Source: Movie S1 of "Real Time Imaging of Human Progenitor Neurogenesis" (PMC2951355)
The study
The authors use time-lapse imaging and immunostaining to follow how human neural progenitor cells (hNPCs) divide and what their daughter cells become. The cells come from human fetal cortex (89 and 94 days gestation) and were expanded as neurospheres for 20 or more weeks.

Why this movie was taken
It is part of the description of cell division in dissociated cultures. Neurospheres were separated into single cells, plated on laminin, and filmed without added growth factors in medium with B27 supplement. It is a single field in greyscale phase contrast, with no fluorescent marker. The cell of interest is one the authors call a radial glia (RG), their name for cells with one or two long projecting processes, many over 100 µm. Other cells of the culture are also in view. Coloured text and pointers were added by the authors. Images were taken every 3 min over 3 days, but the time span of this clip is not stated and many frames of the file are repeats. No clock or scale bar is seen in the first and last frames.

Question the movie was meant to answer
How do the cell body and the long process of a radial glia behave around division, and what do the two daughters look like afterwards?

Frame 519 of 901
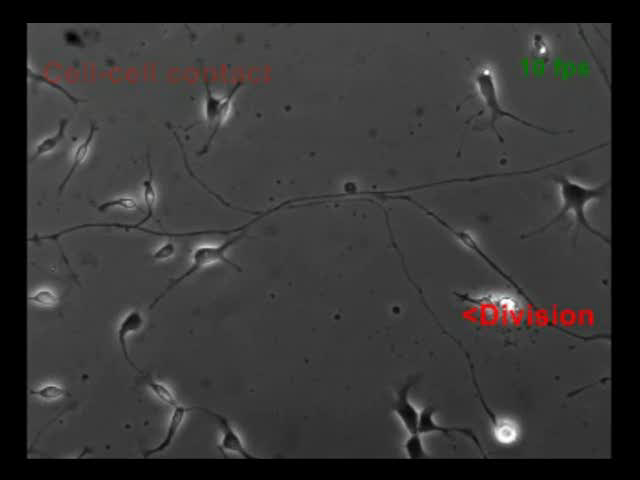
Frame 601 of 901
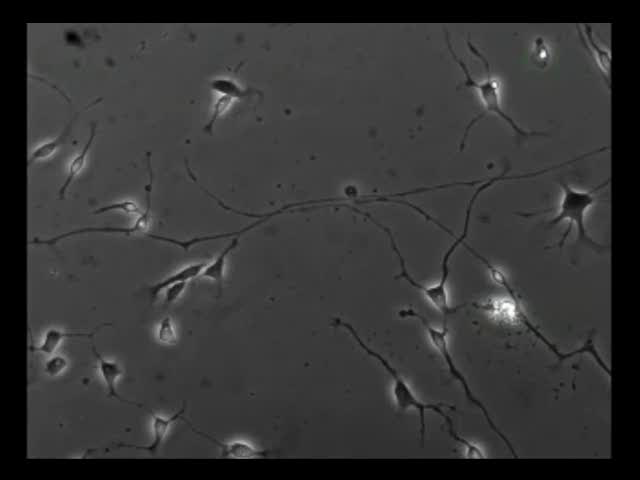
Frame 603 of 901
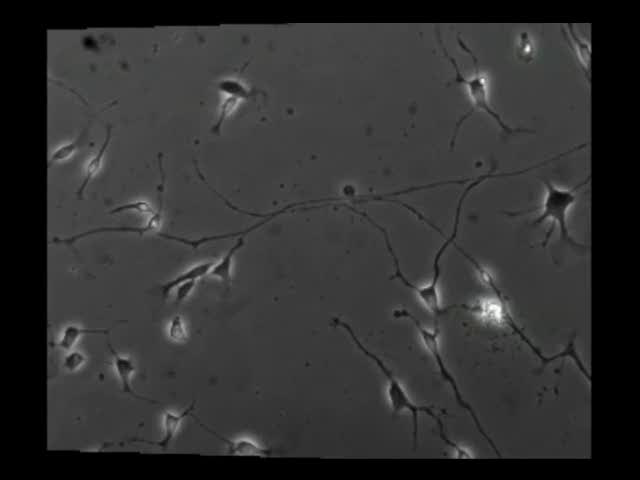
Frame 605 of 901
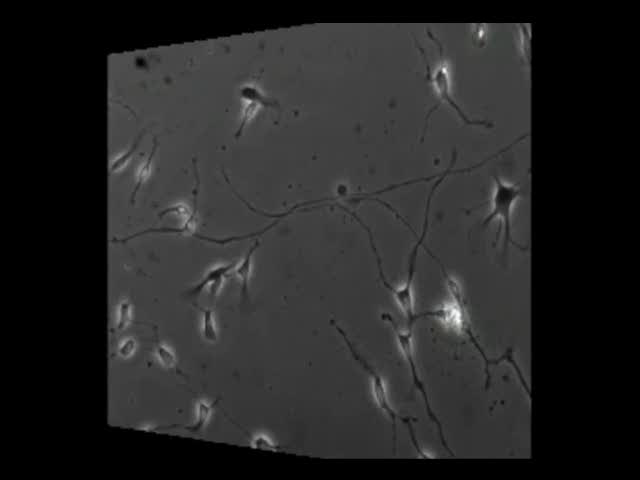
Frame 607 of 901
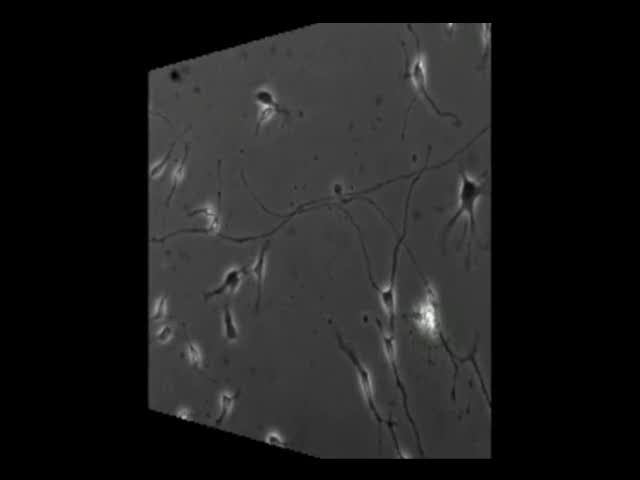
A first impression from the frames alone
An already rounded radial glia soma climbs its own process just before cleavage, without surrounding tissue. Seen: a bright round soma moves about seven of its own diameters up its shaft (519; 823) and cleaves at the end of the climb (849), while the distal tip stays almost fixed. Established: human outer radial glia make a similar jump before cytokinesis, needing myosin II, and do so in dissociated culture [PMC7467727]. Inference: this long-expanded progenitor may keep an outer-radial-glia-like programme. The background presents it only as process retraction.

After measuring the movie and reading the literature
Rounded brain stem cell climbs its own process
In one filmed division, a long-cultured human brain progenitor that had already rounded up slid about seven cell diameters along its own thread-like process while splitting in two, resembling the known 'jump and divide' of human outer radial glia.

What cannot be settled comes first: this movie has no drug and no marker, so neither the force nor the identity of the cell is tested, and there is one event.

Human outer radial glia round up, shoot along a long fibre, and split. Does this 2010 movie show the same act in a cell grown for 20 or more weeks, where the authors' label says only 'process retraction'?

The motion is real. The soma, already bright and round on entering the field, travels 164 px in six image steps, about seven diameters, and the replay gives the same track. Debris drifts about 2 px. Seven other rounded cells in the field move no more than about 5 px over 7-14 images each, though only one was checked to split and they may lack long processes. By the bar of Fig. 2 the distance is about 185 um, and at an inferred 3 min per image it took about 18 min.

Two details refine the first report. The cell elongates after about two thirds of the path, is cleft one step later, and the pair still moves on. And a bead far up the shaft stays put while two nearer beads move about 13 px toward the oncoming soma. The soma seems to take up nearby shaft over an anchored distal shaft. That speaks against recoil of the whole process, but does not show a motor.

Other movies: a shift occurs in S4 (about 1.9 diameters) and, by eye, in S5, both asymmetric. It is absent in the symmetric radial glia divisions of S3 (measured) and S2 (by eye). In S4 rounding during the jump is hidden by saturation, and S5 is weak. Three against two is a lead, not a rule.

Against print, the behaviour is known. PMC7467727 defines it as at least one diameter along the primary process, at least 20 um/h, coinciding with rounding, and uses it to recognise outer radial glia in dissociated primary culture. This cell passes. But its cleavage plane runs about parallel to the process, while in most basal radial glia divisions the upper cell keeps the fibre; this counts against identity. The source paper shows part of the jump in Fig. 2E-G, calls the retraction slight, and leaves outer radial glia identity open.

So the observation stands for one cell. 'Outer-radial-glia-like translocation' is the best description, with retraction after lost adhesion the main rival. What is new is the long-expanded cell source and the bead behaviour. Scoring soma displacement in all 54 dissociated divisions, with HOPX staining and a myosin II inhibitor, would decide.

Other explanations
1. Process shortening at mitotic rounding with loss of soma adhesion (the authors' 'process retraction'), 0.25 as a full account. For: much of the shaft disappears and its bends straighten. Against: seven rounded neighbours and the S3 cell do not move, but the neighbours may lack a long anchored process, so this control is weak. Active pulling and tension release cannot be told apart here.
2. Elastic recoil of the stretched process, 0.1. For: straightening. Against: proximal beads move toward the soma, not the anchor, and steps do not decay. Recoil of only the part next to the soma is not excluded.
3. Medium flow or stage drift, below 0.02. Debris and other round cells stay still; the track follows the shaft.
4. Replay or splice artefact, below 0.02. The replay repeats the first pass and the steps lie between consecutive images.
5. Interkinetic nuclear migration of a ventricular-type radial glia, 0.1. For: soma movement before division, and a cleavage plane parallel to the process. Against (established knowledge): it occurs in G2, before rounding.

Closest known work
PMC7467727 (nearest; passages opened): dissociated primary human cortical progenitors identified as outer radial glia by 'jump and divide' along the primary fibre, with a numerical definition. Same: human fetal cortex, dissociated, long fibre, jump with rounding then cytokinesis. Differs: freshly cultured GFP-labelled primary cells, not cells expanded 20 or more weeks as neurospheres. What is left as new: the cell source (one cell), and the bead evidence that shaft near the soma is taken up while the distal shaft stays fixed (one cell).
PMC6710321 (review, passages opened): translocation along the basal fibre just before cytokinesis, credited to Hansen 2010; myosin II/ROCK dependence to Ostrem 2014; also in organoids (Bershteyn 2017). Those primary papers were not opened.
PMC5290330 (abstract opening only): early neuroepithelial cells retract the process in symmetric division, radial glia keep the fibre.
PMC2951355 (source, opened): same cell, described as process retention.

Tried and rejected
Drift, flow and splicing were tested and rejected. Bead points B and C after frame 843 were dropped because the soma edge captured them. Automatic round-cell detection in S2 and S6 caught mostly other bright objects and was not used. 'Cleaves at the end' is corrected: elongation begins with about one third of the path left. Whole-process recoil is disfavoured. Five searches found no report of the jump in long-expanded neurosphere cells, but they cover only titles and abstracts of open papers. S5 was not measured, because the cell is bipolar, wanders the other way just before (456-491) and then shifts back.

